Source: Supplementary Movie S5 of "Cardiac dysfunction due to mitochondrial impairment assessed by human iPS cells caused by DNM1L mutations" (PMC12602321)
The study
The authors made induced pluripotent stem cells from two children with DNM1L mutations (the gene encodes Drp1, a mitochondrial fission protein), turned them into cardiomyocytes, and compared their mitochondria, calcium handling and beating with cardiomyocytes from a healthy donor.

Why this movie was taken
It belongs to a set of 15 movies of beating cardiomyocytes, which fits three lines (control, patient 1, patient 2) in five conditions: before drug, then isoproterenol (a beta-adrenergic stimulant) at 0.03, 0.1, 0.3 and 1.0 µM, 5 min at each dose. Line and dose are not labelled. From file order this is probably the control line at 1.0 µM, but that is unsure. Single panel, label-free phase contrast in greyscale, no fluorescent marker; 4x objective on a live motion-imaging system (SI8000). Recordings were 10 s at 150 frames/s; the file has 300 frames, and its playback speed relative to real time is not stated. Scale bar 200 µm.

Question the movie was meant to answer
How do the cells in this field move during beating, how often, and how fast do they contract and relax?

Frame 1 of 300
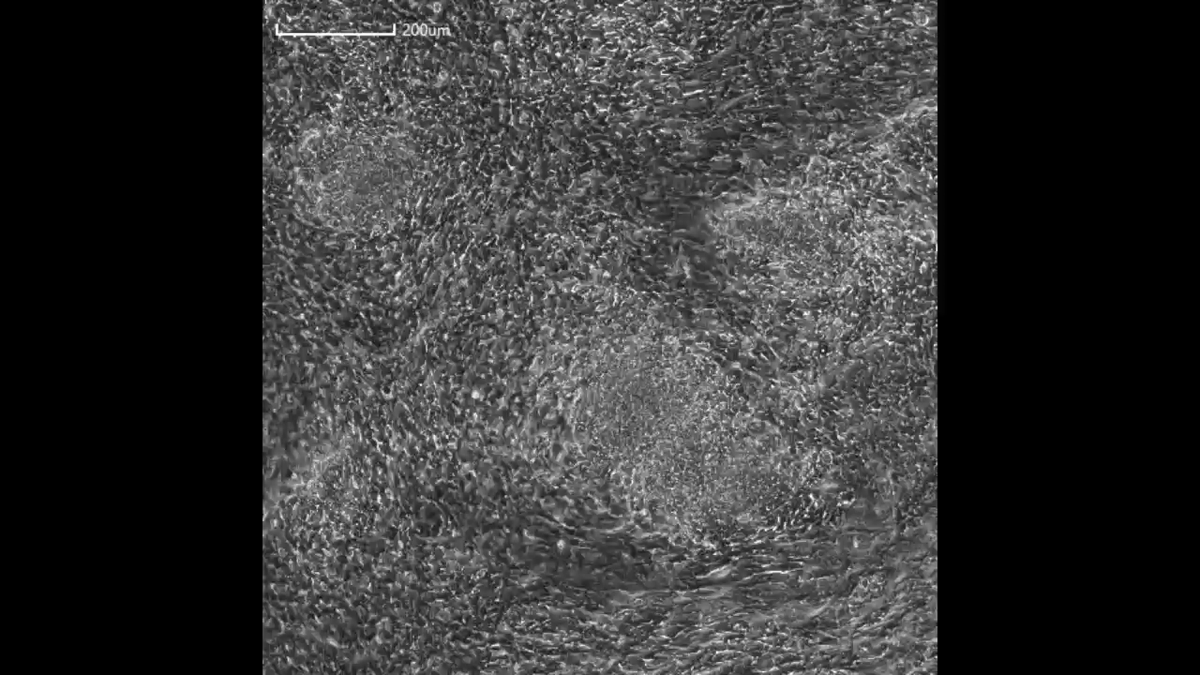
These induced cardiomyocytes have grown into a confluent sheet, and such sheets normally beat as one electrically coupled tissue. In cardiomyocytes generally, an action potential spreads through gap junctions, L-type channels admit calcium, and ryanodine receptors release more from the sarcoplasmic reticulum; myosin then pulls on actin until SERCA and the sodium-calcium exchanger clear the calcium and the cells relax. Mitochondria supply the ATP for both crossbridges and pumps, which is why a Drp1 fission defect could alter beating. Isoproterenol, acting through beta receptors, cAMP and PKA, usually quickens the rate and speeds contraction and relaxation; this is probably the control line at the top dose, though that is unconfirmed.

The sheet is uneven. Cells lie in locally aligned, elongated bands along the lower part and upper edge, while elsewhere they are short and less ordered, and several finely granular patches, one large and near the centre, are probably thicker or more densely packed cell clusters. Phase contrast shows cell borders and refractile granules but neither sarcomeres nor calcium. Alignment should influence the direction of local pull, and thick areas may be tugged differently from thin ones. One still cannot tell whether the tissue is resting or mid-beat; displacement of these textures in later frames will.

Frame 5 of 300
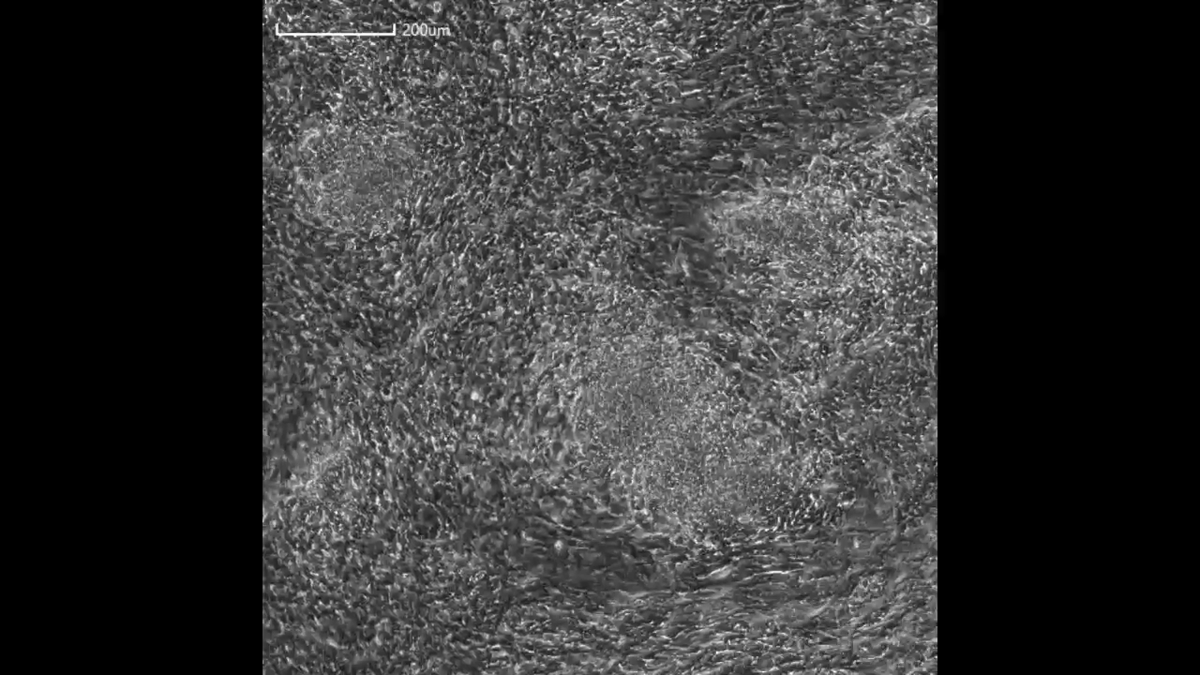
The sheet is already moving, so the first frame probably caught it partway through a beat. Cells between the central dense cluster and the aligned band below slide together by about 4 µm. A refractile body in that band also shifts about 4 µm away from the cluster, most of it early, and then nearly settles; a rounded cell beside the cluster moves about 2 µm in a slightly different direction. Cells between the cluster and the dense patch near the upper aligned band shift about 4 µm the other way, and those along the upper edge and on the cluster's far side about 2 µm, while the cluster's core barely moves. Regions moving in different directions argue against stage drift and for local forces passed through cell junctions.

Slowing displacement, directed away from the cluster on more than one side, fits the tail of relaxation, when calcium has fallen and stretched neighbours recoil, but it also fits cells nearing peak shortening. Only the next reversal or rest will tell which. These four intervals span about 27 ms at the recording rate, or longer if frames were dropped, so I would not quote a speed yet.

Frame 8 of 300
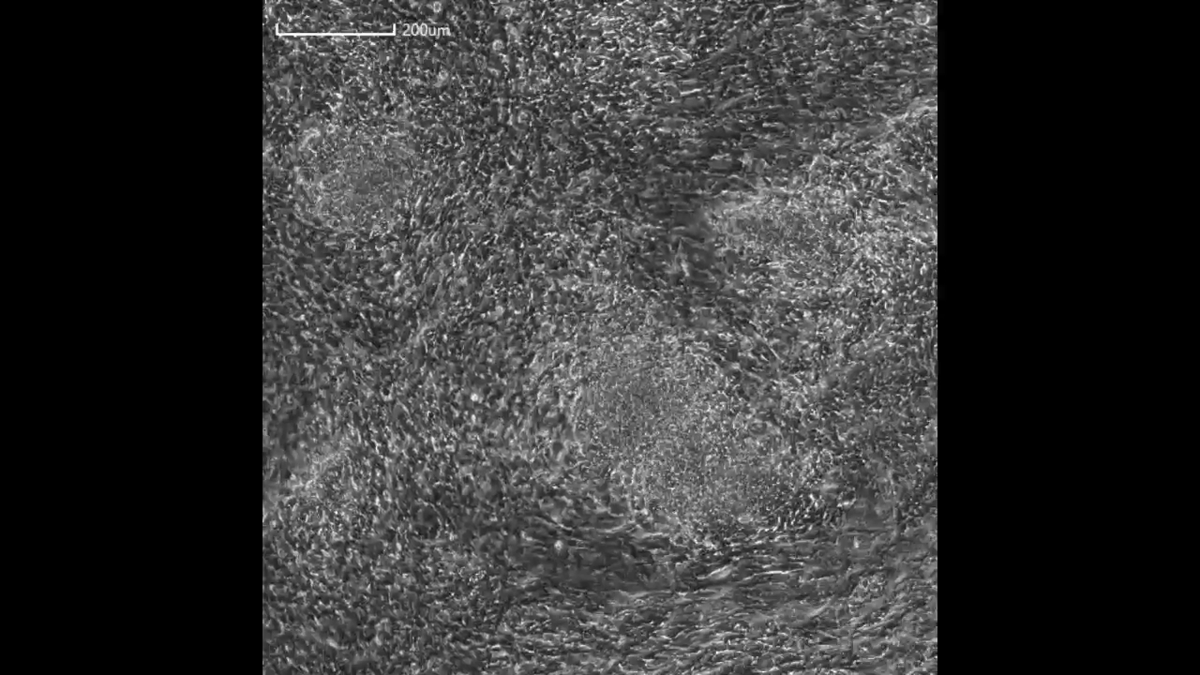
The sheet has now come to rest. The refractile body in the aligned band, which had been sliding away from the central cluster, already holds its place. The rounded cell beside the cluster finishes later: it slides about 2 µm further toward the lower band up to frame 7 and then stops. Cells on the cluster's far side and along the upper edge complete their last few tenths of a micrometre in the same frames. The slowing seen earlier has therefore ended in a pause, reached sooner in the lower band than beside the cluster.

A pause means that force and elastic load are roughly balanced. The cells are probably in diastole, with calcium low and few crossbridges attached, but a brief hold at peak shortening would look the same. Duration could separate them: these three intervals last 20 ms if every recorded frame was kept, short enough for a contraction peak, but about 100 ms if the file spans the full 10 s, which would favour rest. The direction of the next movement should help settle it.

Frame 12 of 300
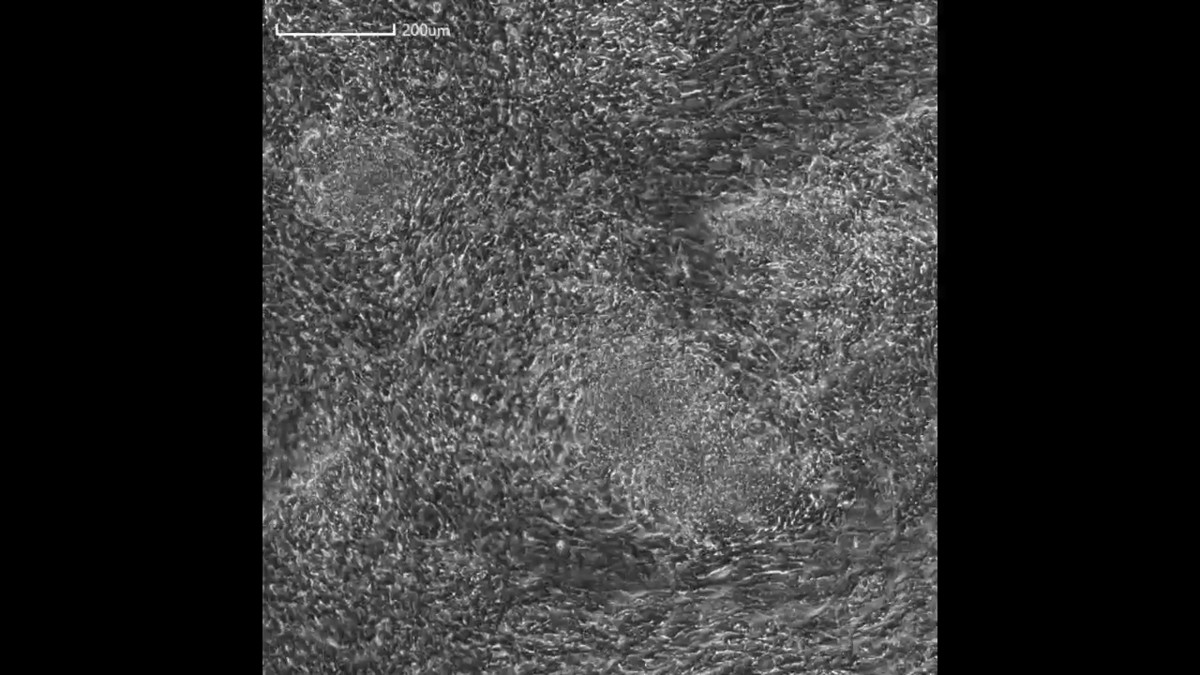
The pause ends at frame 12, when the sheet abruptly begins a new movement, probably a contraction. Between frames 11 and 12 the refractile body in the lower band jumps about 3 µm toward the central cluster. In the same interval, cells on the cluster's flank beyond the rounded cell move 3 to 4 µm toward the lower band, and cells between the cluster and the other dense patch shift about 3 µm toward the cluster. The rounded cell itself, between two of these regions, is hardly displaced.

This sudden start reverses the slow, fading movement of frames 1 to 5. Rising calcium recruiting crossbridges across a coupled sheet would produce such an abrupt, widespread onset, whereas recoil after a held peak should usually begin more gently. The quiet between frames 8 and 11 was therefore most likely diastole. Action potential and calcium remain invisible, and one frame is too coarse to say which region started first.

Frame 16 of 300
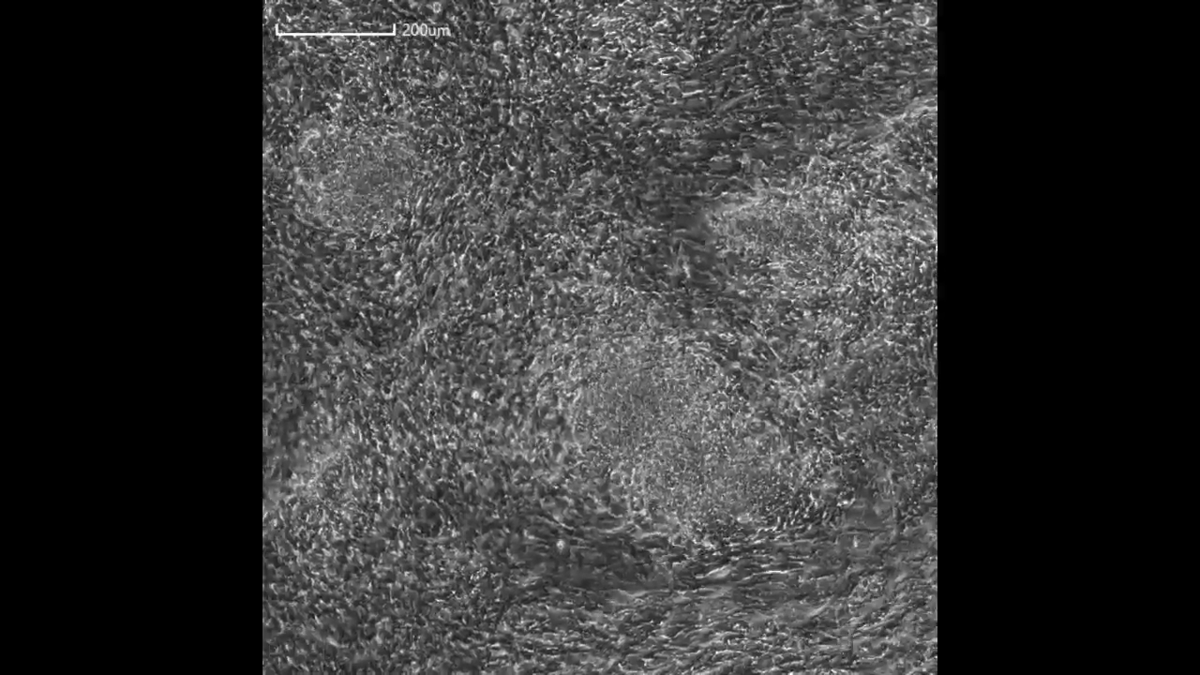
The sheet has passed its contraction peak in some regions while others are still pulled furthest. The refractile body in the lower band reaches about 6 to 7 µm toward the central cluster at frames 13 to 14, and by 16 has eased back to about 4 µm, so its similar positions at 12 and 16 lie on opposite sides of a peak. The rounded cell beside the cluster slides steadily from 13 onward, by about 4 µm away from the lower band by 16. Cells between the cluster and the dense patch near the upper aligned band are drawn almost 5 µm toward the cluster, and even the upper edge and the cluster's far side move by about 2 µm, while the core shifts only about 1 µm.

This is a field-wide beat: calcium has probably recruited crossbridges in most of the sheet within a frame or two, and the local direction depends on which neighbours pull harder. The rounded cell's late slide coincides with easing in other regions, so it could be shortening late or being released by one side and drawn by the other.

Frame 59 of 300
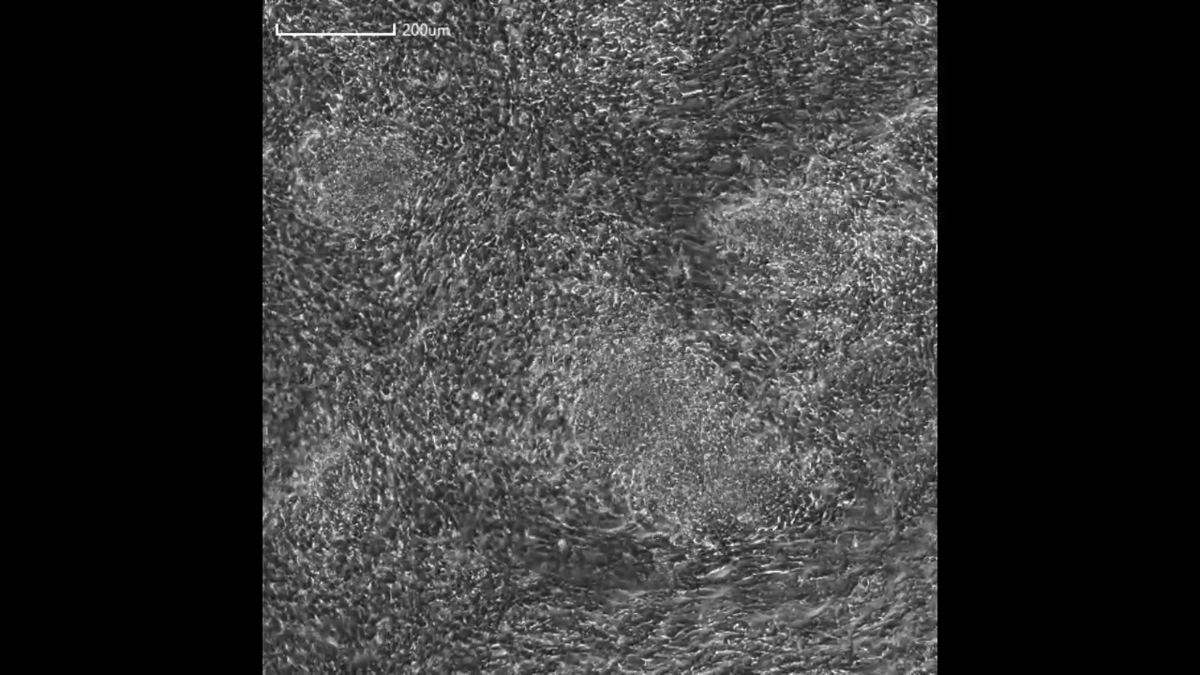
The sheet is beating regularly, and the cycle now shows which phase is rest. Between beats, the refractile body in the lower aligned band holds one position for about half the cycle. It is then drawn about 6 µm toward the central cluster and returns within about five frames. The rounded cell beside the cluster follows later, reaching about 4 µm along its flank in each full cycle, and stands 2 to 3 µm out at frame 59. The long pause is therefore diastole and the brief pull contraction: frames 1 to 5 caught relaxation and frame 12 the onset of a beat. A stalled return at frames 18 to 26 is mostly repeated or barely updated video and should not be read as held tension.

One beat takes about 15 frames. At 150 frames/s that would be 10 beats per second, implausible for human cardiomyocytes; if the file spans 10 s, it is about 2 per second, fitting beta-adrenergic drive without proving it. My shorter timings were probably wrong. Positions recur and the clusters look unchanged, implying reversible shortening.

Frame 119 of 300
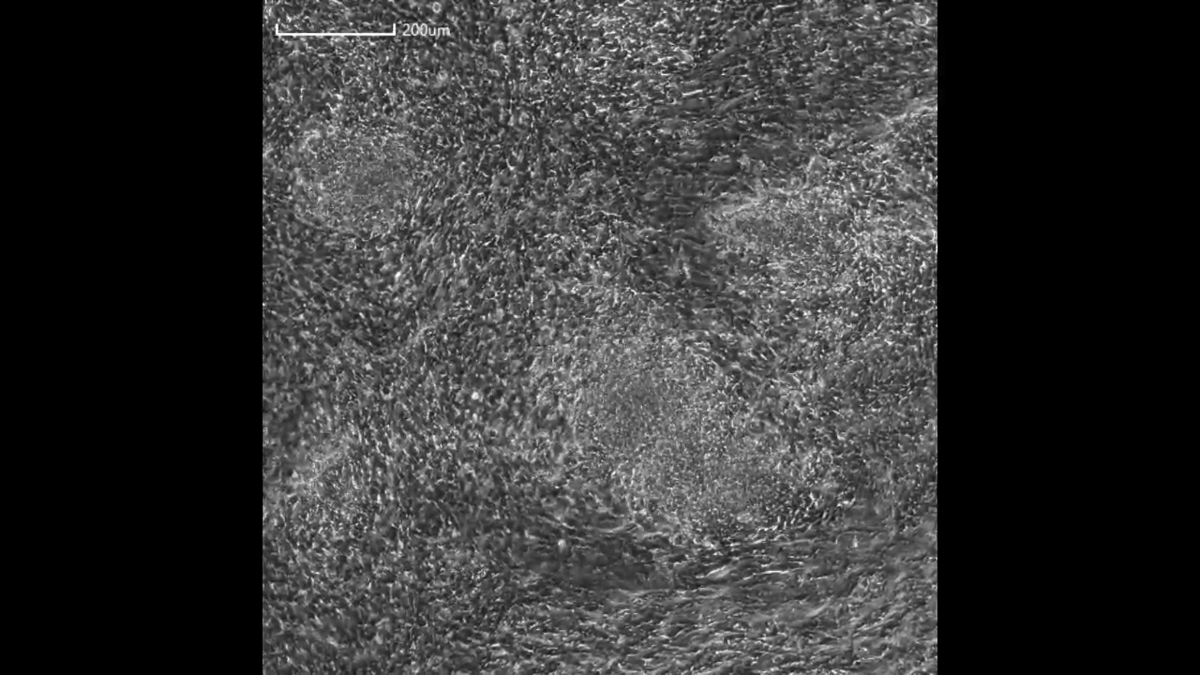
The sheet keeps beating with the same rhythm and strength, so pacemaking, calcium release and calcium removal are probably repeating closely from beat to beat. The refractile body in the lower aligned band is again drawn about 6 µm toward the central cluster. It was in nearly the same place at frame 59, 60 frames earlier, as expected if four 15-frame beats separate the two.

Shortening is faster than relaxation. The body makes most of its inward move within about two frames, eases back over about five, then rests for roughly half the cycle. Abrupt calcium release recruiting crossbridges, then slower calcium clearance and crossbridge detachment, would explain this; isoproterenol usually hastens clearance, but without the untreated recording its effect cannot be judged.

The rounded cell reaches its furthest point about three frames after the body, as it did around frame 16. That delay alone does not show the direction of electrical spread. The clusters and bands keep their arrangement, with no sign of weakening or lasting shortening.

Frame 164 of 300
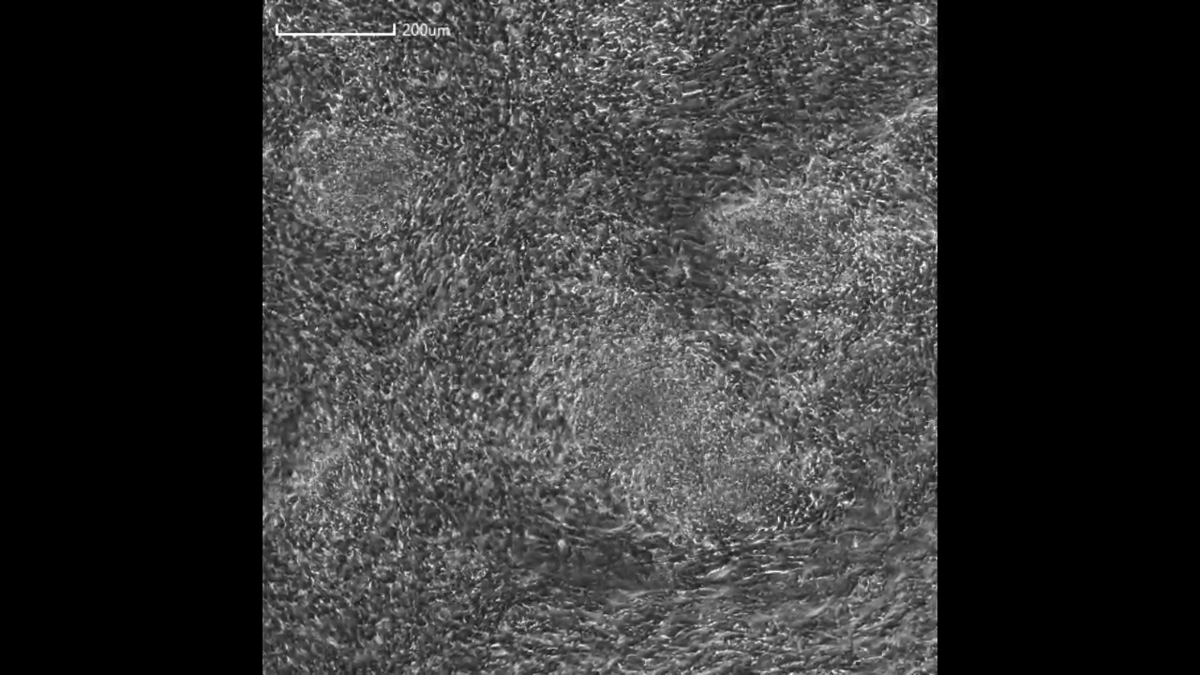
The sheet is still beating about every 15 frames with unchanged strength, so excitation and calcium cycling probably remain steady. The refractile body in the lower band is again pulled about 6 µm toward the central cluster, reaching the same place as at frame 119, three beats earlier. It returns to the same rest position between beats, so I see no lasting shortening.

The rounded cell beside the cluster lags the body by about two frames in both pull and return. If the file spans 10 s, that is roughly 70 ms across 300 µm, or about 4 mm/s, far slower than the roughly 0.2 m/s measured in other such sheets (PMC7511828). The lag is therefore probably mechanical and does not reveal where the beat starts.

Its neighbours support this. Cells on the cluster's flank just beyond it start about as early as the body, moving up to 5 µm toward the lower band, and first carry the rounded cell about 1 µm that way; cells on its band side then draw it back and out. It seems to sit where opposing pulls meet, so its late excursion may mark a shift in balance rather than late activation.

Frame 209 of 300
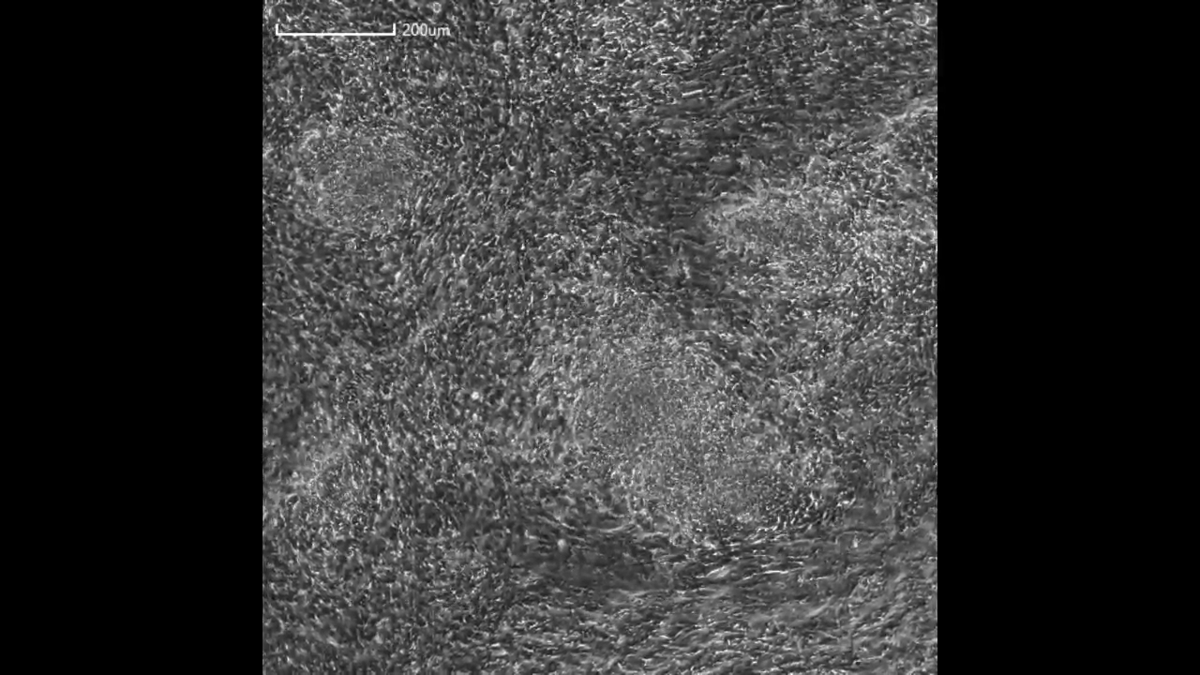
The sheet completes three more beats and returns to the same contracted state, so pacemaking, calcium release and clearance are probably still repeating closely. The refractile body in the lower band again peaks about 6 µm toward the central cluster, as around frames 119 and 164. With frame 59 at the same phase, ten beats fit 150 frames, and individual intervals stay between about 14.8 and 15.2 frames. The body's rest still occupies about half the cycle, with no sign of fatigue or rising resting tension.

The rounded cell's lag recurs. It stands about 2 to 3 µm along the cluster's flank while the body already begins to ease. Simple elastic towing by the lower band alone should move both together, but the rounded cell is also pulled by the flank cells beyond it, which move about 5 µm the opposite way. It could therefore advance late because that opposing pull fades first; later or slower local shortening is also possible. Calcium imaging would be needed to tell these apart.

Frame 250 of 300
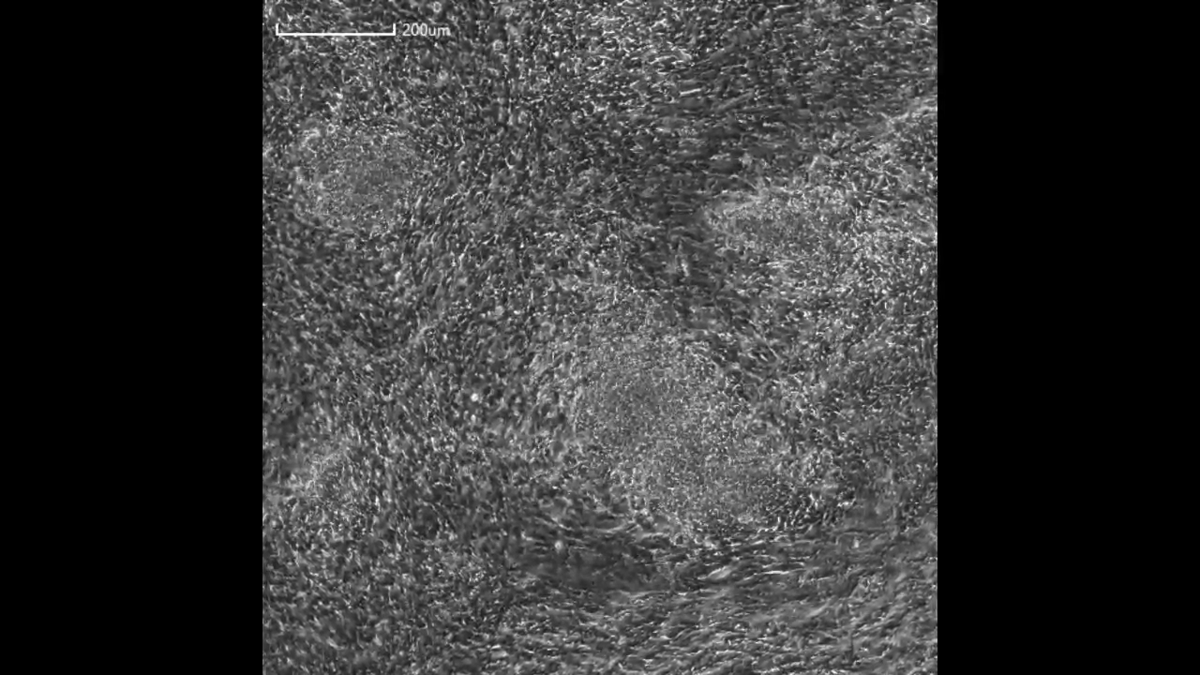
The sheet is in diastole now, having just completed another beat, and its calcium is probably low while pacemaker currents or incoming excitation prepare the next one. The refractile body in the lower band left rest at about frame 236, was 5 µm toward the cluster by 237, peaked at about 6 µm at 238, was already easing at 239 and was back by 243 to 244. It has rested since, so the displaced phase lasts about eight frames, roughly 0.27 s if the file spans 10 s.

The rounded cell is first carried 1 to 1.5 µm toward the lower band at 236, crosses its rest position around 237, is furthest the other way, by about 4 µm, at 240 to 241, and settles only by about 246 to 248. Both landmarks match their positions at frame 235, so the 15-frame cycle holds and recoil looks complete. The brief opposite movement shows that the cell is already under load when the body starts, so opposing neighbours explain its late excursion at least as well as separate late shortening.

